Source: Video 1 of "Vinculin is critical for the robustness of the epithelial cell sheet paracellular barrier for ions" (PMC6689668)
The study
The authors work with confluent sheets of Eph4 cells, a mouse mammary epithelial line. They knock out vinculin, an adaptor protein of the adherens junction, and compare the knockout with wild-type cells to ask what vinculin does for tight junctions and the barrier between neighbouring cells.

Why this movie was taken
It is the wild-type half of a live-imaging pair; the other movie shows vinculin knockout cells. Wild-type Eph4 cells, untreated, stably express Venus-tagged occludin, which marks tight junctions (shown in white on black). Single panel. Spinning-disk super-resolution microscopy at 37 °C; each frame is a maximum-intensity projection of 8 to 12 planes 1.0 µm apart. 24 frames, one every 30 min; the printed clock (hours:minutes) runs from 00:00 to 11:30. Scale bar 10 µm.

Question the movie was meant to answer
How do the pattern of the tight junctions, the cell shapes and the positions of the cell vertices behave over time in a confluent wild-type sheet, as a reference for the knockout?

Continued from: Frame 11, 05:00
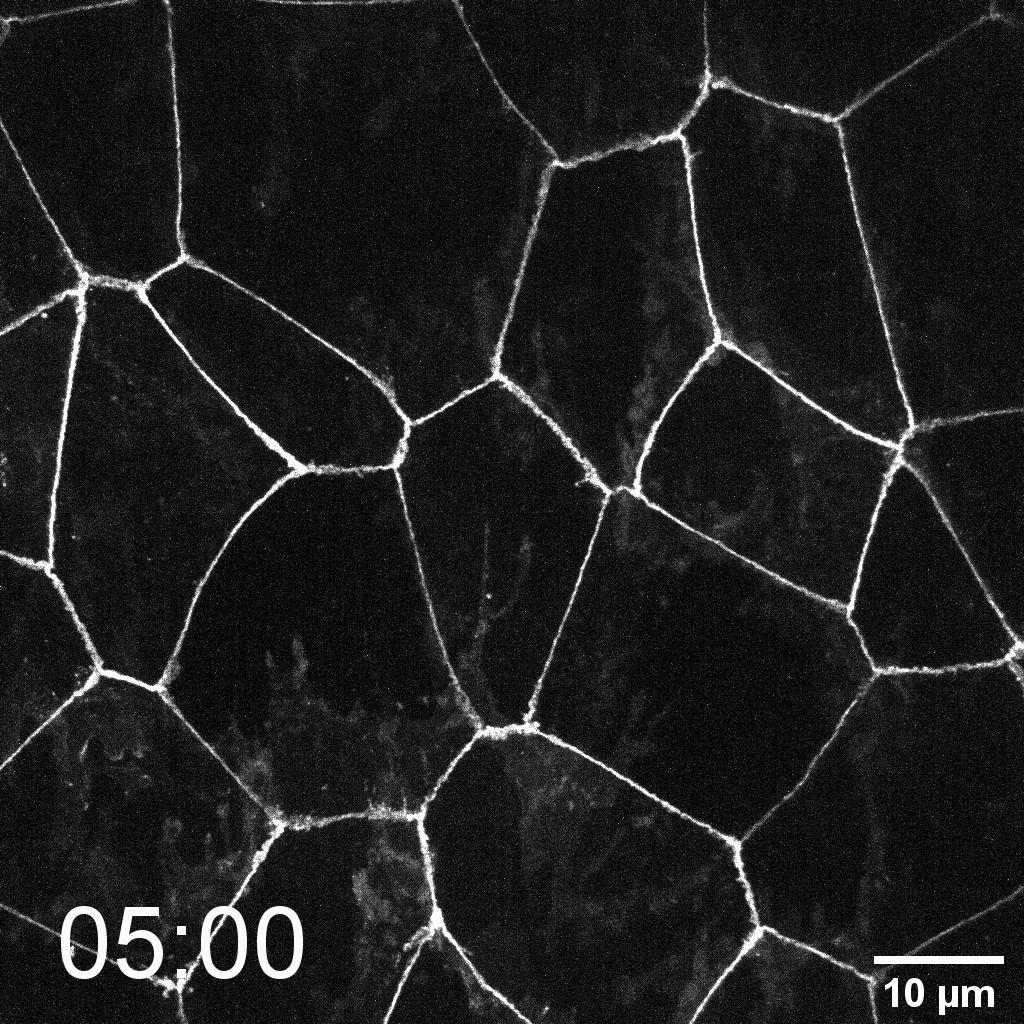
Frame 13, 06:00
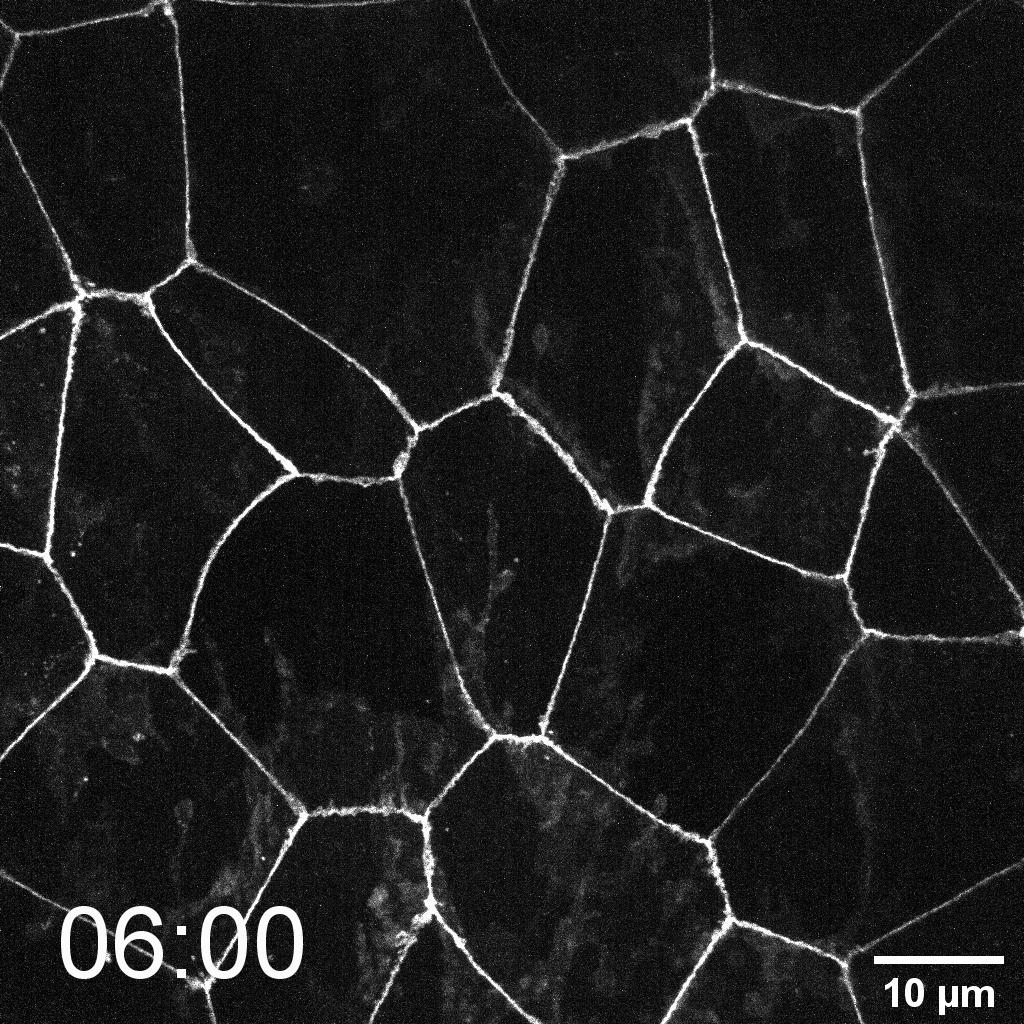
The sheet now shears and narrows across its lower half, and one short contact collapses to a point. Lower-right vertices move about 2 µm leftward as lower-left ones move nearly 2 µm rightward. Vertices along the right side also rise 2–3 µm while central ones sink about 1 µm. Opposed movements mean real deformation, probably from uneven contraction or basal crawling, and total apical area of the cells in view falls another 4%.

The large central-right cell is sheared: its lower border loses about 3 µm while its right border gains about as much. Two opposite sides of the four-sided cell shorten by 2–3 µm and another lengthens by over 1 µm.

At the four-sided cell's right corner, its roughly 1 µm contact with the cell to the right shrinks to a fourfold point by 06:00, the intermediate from which a neighbour exchange could proceed or reverse. Venus-occludin stays continuous and bright there. The short border at the opposite corner instead grows by nearly 1 µm, mainly in the second half hour. The dim cell's bulging border remains curved as its ends approach, so that imbalance outlasts the four-sided cell's earlier bow. Its basal fingers become longer and more separate.

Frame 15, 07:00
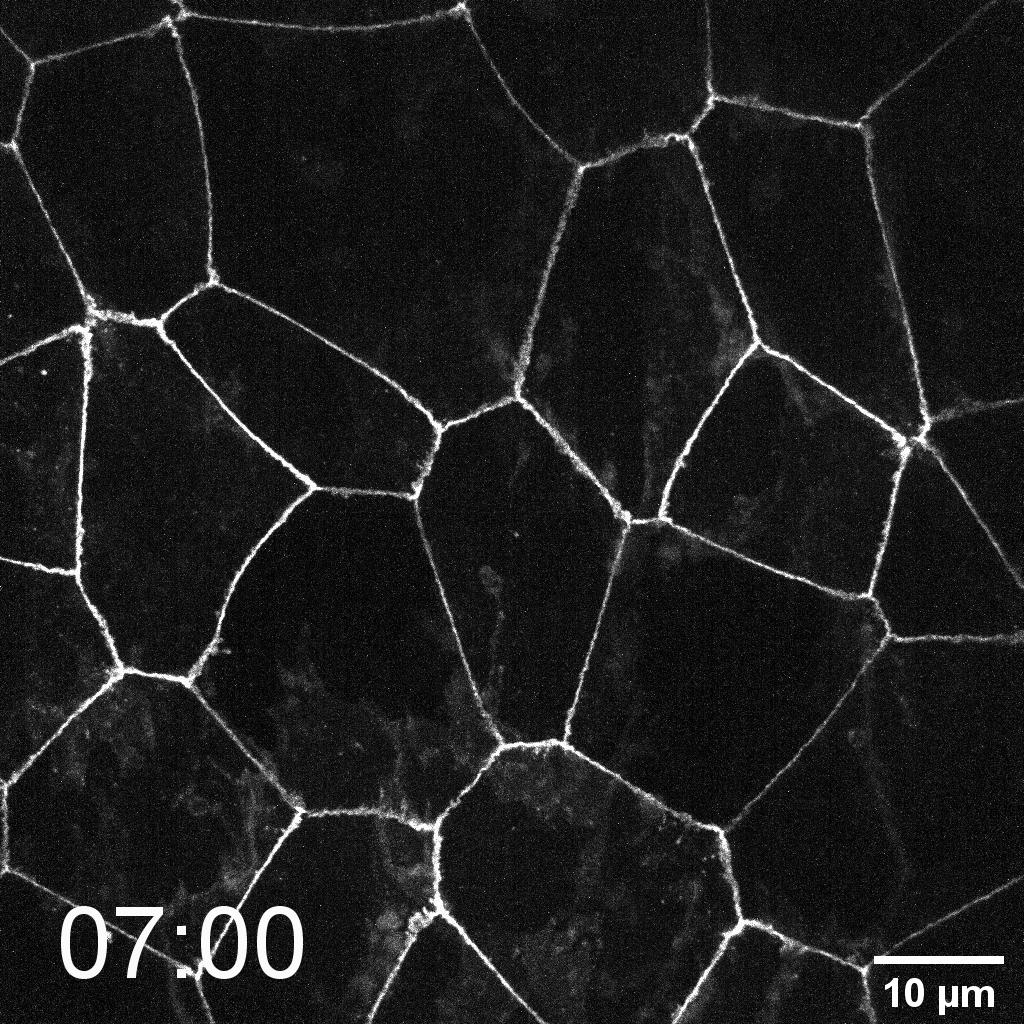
The sheet relaxes some local imbalances while one pair of neighbours parts and another meets. At the four-sided cell's right corner, the fourfold point resolves the other way: by 06:30 a new link begins to part that cell from its right-hand neighbour, and by 07:00 the cells above and below share a contact more than 1 µm long. Venus-occludin is faint over a fraction of a micrometre in this new link, though still above background, so the belt is probably still filling in there. This is a small neighbour exchange, with no open gap seen.

Most vertices move 1–2.5 µm rightward, but the one at the base of the dim lower-left cell and those at the top centre hardly shift sideways, so drift alone cannot explain it. The dim cell's lower-left border consequently shortens by nearly 2 µm, and its bulge into the left neighbour roughly halves in depth. That imbalance was therefore long-lived but reversible, probably easing through lower pressure in the dim cell or firmer border tension.

The border above the dim cell's upper-right corner lengthens steadily by nearly 1.5 µm, and the crowded far-left pair of vertices spreads apart slightly. The dim cell's basal fingers shorten and become patchier.

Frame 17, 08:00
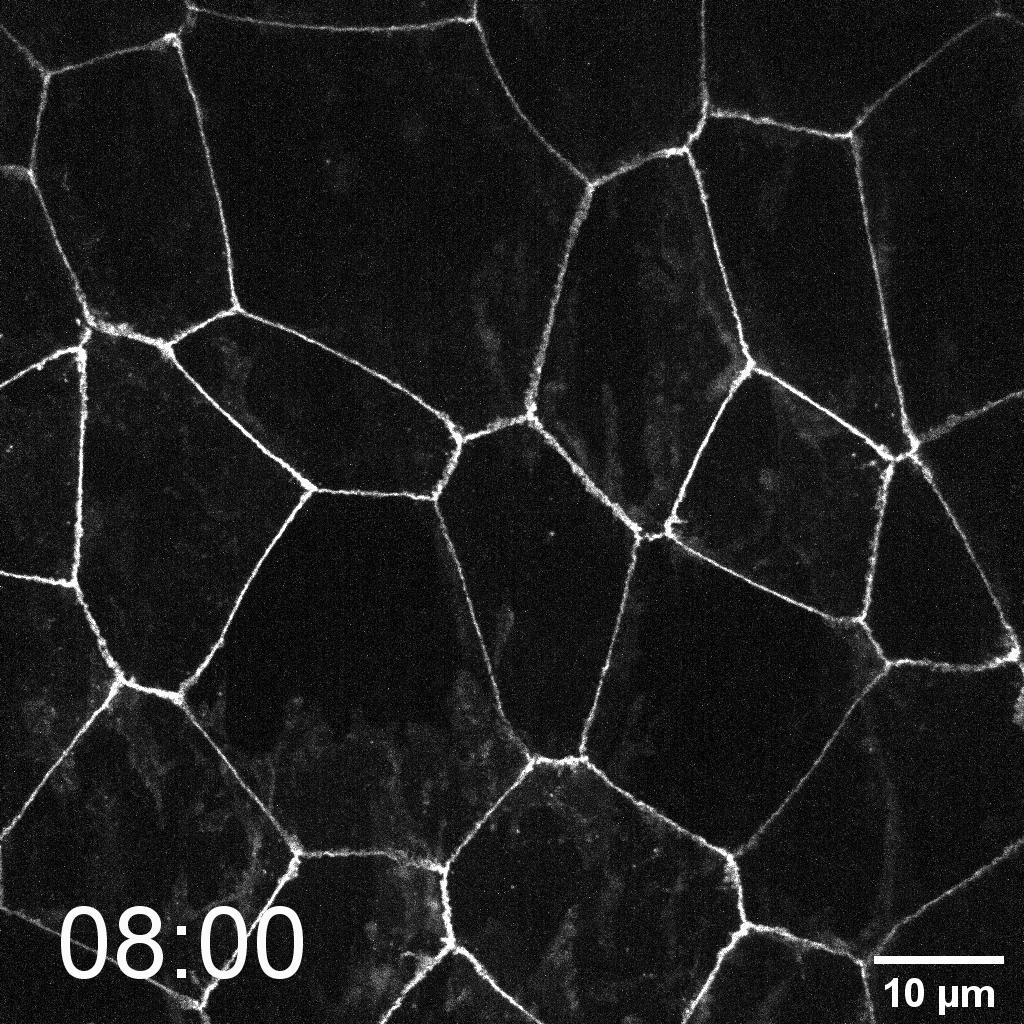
The dim lower-left cell spreads its apical surface, and its long-lived bulge is released. All six sides lengthen, by about 1–3 µm, its apical area grows by roughly a quarter, mostly in the second half hour, and its upper-left border, shared with the left neighbour, becomes nearly straight. Lost bulging during expansion fits a fall in its apical contraction and pressure, or pulling by neighbours. Its lower vertices descend about 3 µm while its upper-left vertex barely moves, so this is stretch, not drift. The bottom-centre cell is compressed, with several sides losing about 0.5–1.7 µm and its area falling by almost a tenth.

The crowded pair at top left opens from just over 1 to nearly 3 µm. At the four-sided cell's right corner, the new short link persists near 1.5–2 µm and its faint spot brightens, so the cells above and below keep their contact and the belt there fills in. The short border on that cell's left persists though slightly shorter. Venus-occludin stays continuous even along the rapidly extending borders.

Beneath the dim cell, the basal sheet spreads into a broad, lobed front.

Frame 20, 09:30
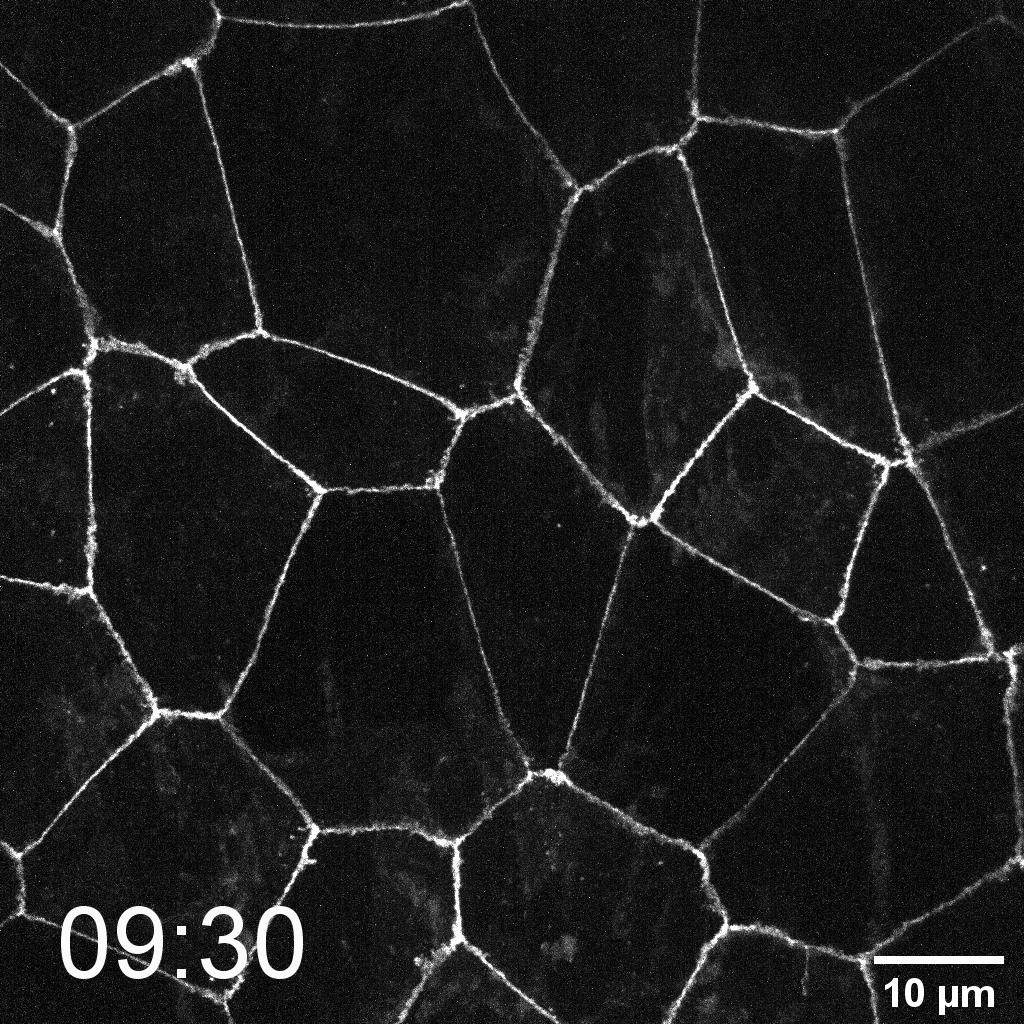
The sheet narrows across its lower half, pushing two short borders toward neighbour exchange without completing one. Left-hand vertices move up to 3 µm rightward while several lower-right ones move about 2–3 µm leftward, so this is real convergence and not drift. The short border left of the four-sided cell shrinks from about 2.4 to 1.4 µm, reversing its earlier growth. The central cell's bottom border drops from nearly 4 to about 2 µm, mainly in the last half hour. Venus-occludin stays continuous at both and is bright there, perhaps because shortening crowds the belt.

The dim lower-left cell loses about 15% of its apical outline, mostly before 09:00, undoing much of its expansion. Its bulge does not return, so apical area and bulging are not simply linked, and neighbours' forces probably contribute. The top-left pair keeps opening, to about 4 µm.

The dim cell's broad basal front fades to sparse patches, through retraction or a focus change.

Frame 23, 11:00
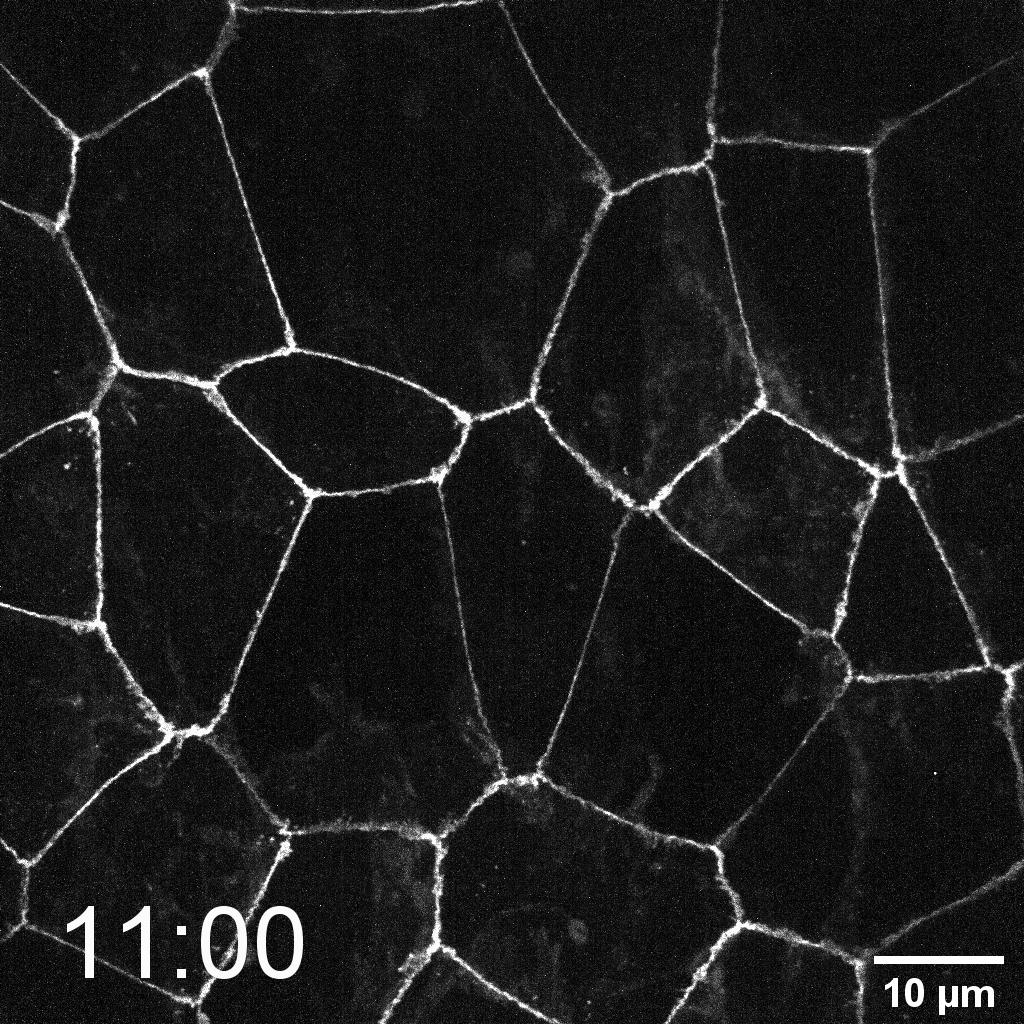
The sheet widens again at its base while it shears, reversing the last convergence. Upper vertices move about 2–3 µm rightward as several at the lower left and lower middle move 1–2 µm leftward, so drift alone cannot explain it. The bottom-centre cell widens by roughly 2.5 µm.

The central cell's bottom border relengthens from about 2 to nearly 3 µm, backing away from a neighbour exchange; the short border left of the four-sided cell persists near 2 µm. The far-left vertex pair opens from about 2 to over 4 µm. Contraction risk instead shifts to a lower-left border, which shrinks from about 5 to 3 µm, mostly in the last half hour, and to one at upper right, losing about 1 µm. No neighbours clearly exchange.

The small cell left of centre shortens along its length, and its upper border bows into the large cell above, probably because pressure outweighs slackened tension. Venus-occludin stays continuous, though one lower-left border becomes broad and faint, possibly as the belt tilts in depth.

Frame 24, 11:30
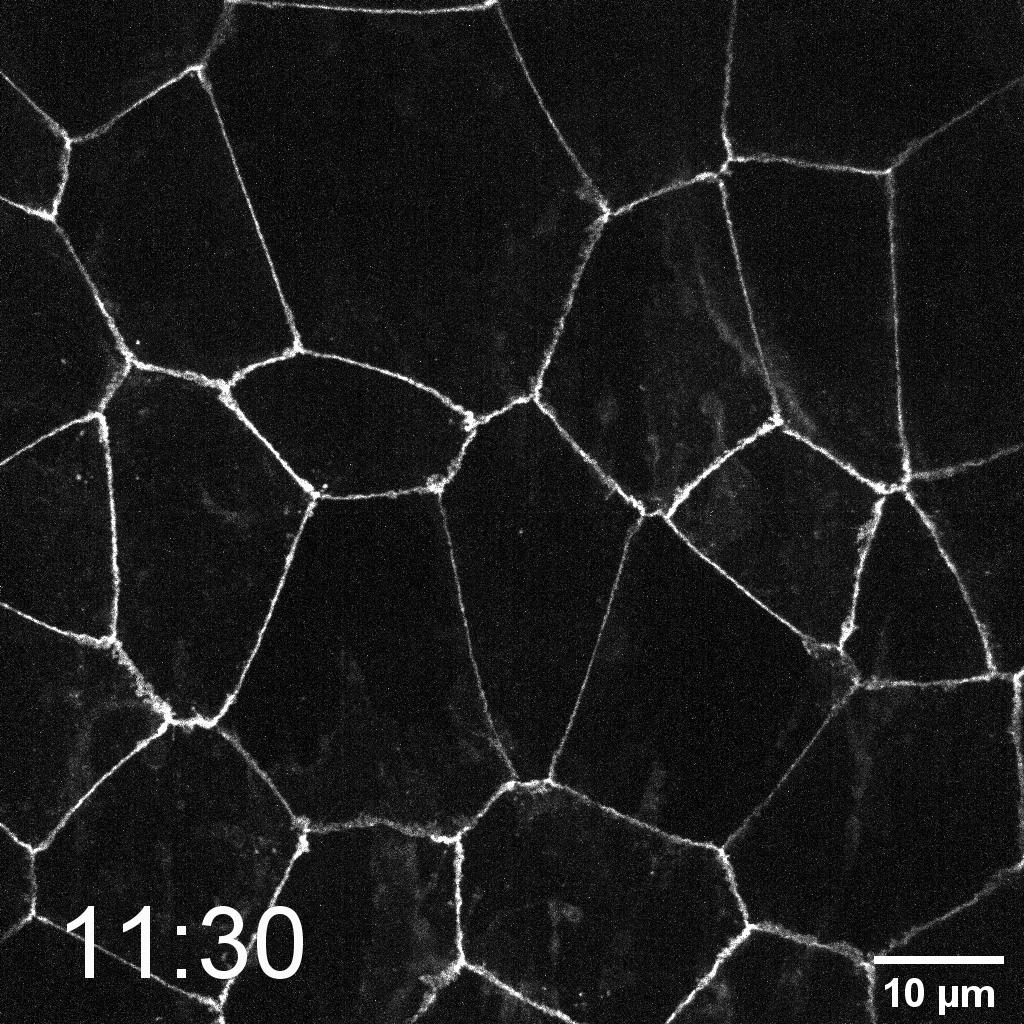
The sheet is compressed vertically on both sides of its midline, again changing borders without exchanging neighbours. Upper-right vertices descend about 1–1.7 µm while several at the lower left rise 0.5–1 µm, opposing movements that drift cannot produce.

The strain concentrates at the large cell left of the dim one: its lower-left border shrinks from about 10 to 7.5 µm as its ends approach. Venus-occludin there becomes broad and ruffled, probably because the border shortened faster than membrane and belt could be removed, though tilting in depth could contribute. The dim cell's own lower-left border instead gains about 1 µm, and the short border between the two stops shrinking and holds near 3 µm. The central cell's bottom border holds too, while that left of the four-sided cell remains just under 2 µm.

The recording therefore ends with a sealed, mobile wild-type sheet: vertices wander, borders lengthen and shorten, the belt shows no resolved break, and new contacts formed only at two crowded vertices. The nine cells always in view end with about a sixth less combined apical area than at the start. Whether vinculin provides this resilience needs the knockout comparison; occludin continuity alone does not measure barrier function.

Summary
The Eph4 sheet stays closed by rebuilding its apical belt as cells pull on one another. Actomyosin probably supplies the pull, and junction complexes pass it between neighbours; this movie labels only the belt. Venus-occludin runs around cells from 00:00 to 11:30 with no resolved break, and no cell visibly divides or is extruded. Strain fluctuates: cells stretch at 04:00, compress at 04:30, shear at 06:00, converge by 09:30 and widen by 11:00. Opposed vertex movements show real deformation, not drift. Beneath this runs a slow trend: the nine cells always in view lose about 17% of their combined apical area, most of it between 04:00 and 05:30.

A near-fourfold contact opens by 01:30 into a border that reaches 4–5 µm by 07:00 and ends between 2 and 3 µm. At the four-sided cell's right corner, the contact with the cell to its right shrinks to a fourfold point at 06:00, and by 07:00 the cells above and below touch instead. The border between the dim cell and its left neighbour bows from about 04:30, most at 06:00, and is nearly straight by 08:00. At 11:30 one shortened border of that neighbour looks broad and ruffled, perhaps with excess membrane or tilt in depth.

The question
In this wild-type field, tight junctions form continuous, mostly thin and straight lines. Cells remain largely convex polygons apart from transient bows, though several change markedly: the small upper-left cell loses over a quarter of its area and a third of its length, and the bottom-centre cell about 30% of its area. Vertices wander by micrometres, but nearly all stay three-cell points with occludin running through them. Neighbours are almost entirely conserved; one small exchange occurs. Frames 00:00, 04:00, 06:00, 07:00 and 11:30 show this.

The movie answers the descriptive question clearly, but serves only partly as a reference: it is one field, brief breaks could fall between 30-minute frames, and neither tension nor permeability is measured. In the companion knockout movie, also one field, more borders are bowed or fringed with occludin, and a small cell outline shrinks to a ring. That fits a role for vinculin in keeping borders straight, but two single fields cannot prove it.

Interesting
1. The four-sided cell's right corner exchanges its short contact between 05:30 and 07:00, and the new one persists at 11:30. Occludin is faint for a fraction of a micrometre in the new link at 07:00 and brighter by 08:00. This suggests a neighbour exchange without opening the seal, the new belt filling in afterwards; I am confident of the exchange, less of the seal. Minute-scale three-dimensional imaging with a tricellulin marker and a tracer could test it.

2. Some upper-left borders change persistently beneath the fluctuations: a short one grows from about 2.5 µm (00:00) to 4.5 (05:00), 6.5 (08:00) and 8 (11:30), while the small cell's two long sides shrink from about 22 to 14 and 19.5 to 10.5 µm. The small cell is thus becoming rounder and smaller; the cause is unknown. Neighbours' pull, its own apical constriction or local belt turnover could explain it. Laser ablation would test tension, and occludin photobleaching would test exchange.

3. Faint fingered sheets reshape beneath dim cells, especially the lower-left one. They are probably neighbours' basal protrusions that help deform the sheet; confidence is moderate because focus affects them. Mosaic membrane labels, z-stacks, traction microscopy and Arp2/3 inhibition could identify them and test their contribution.

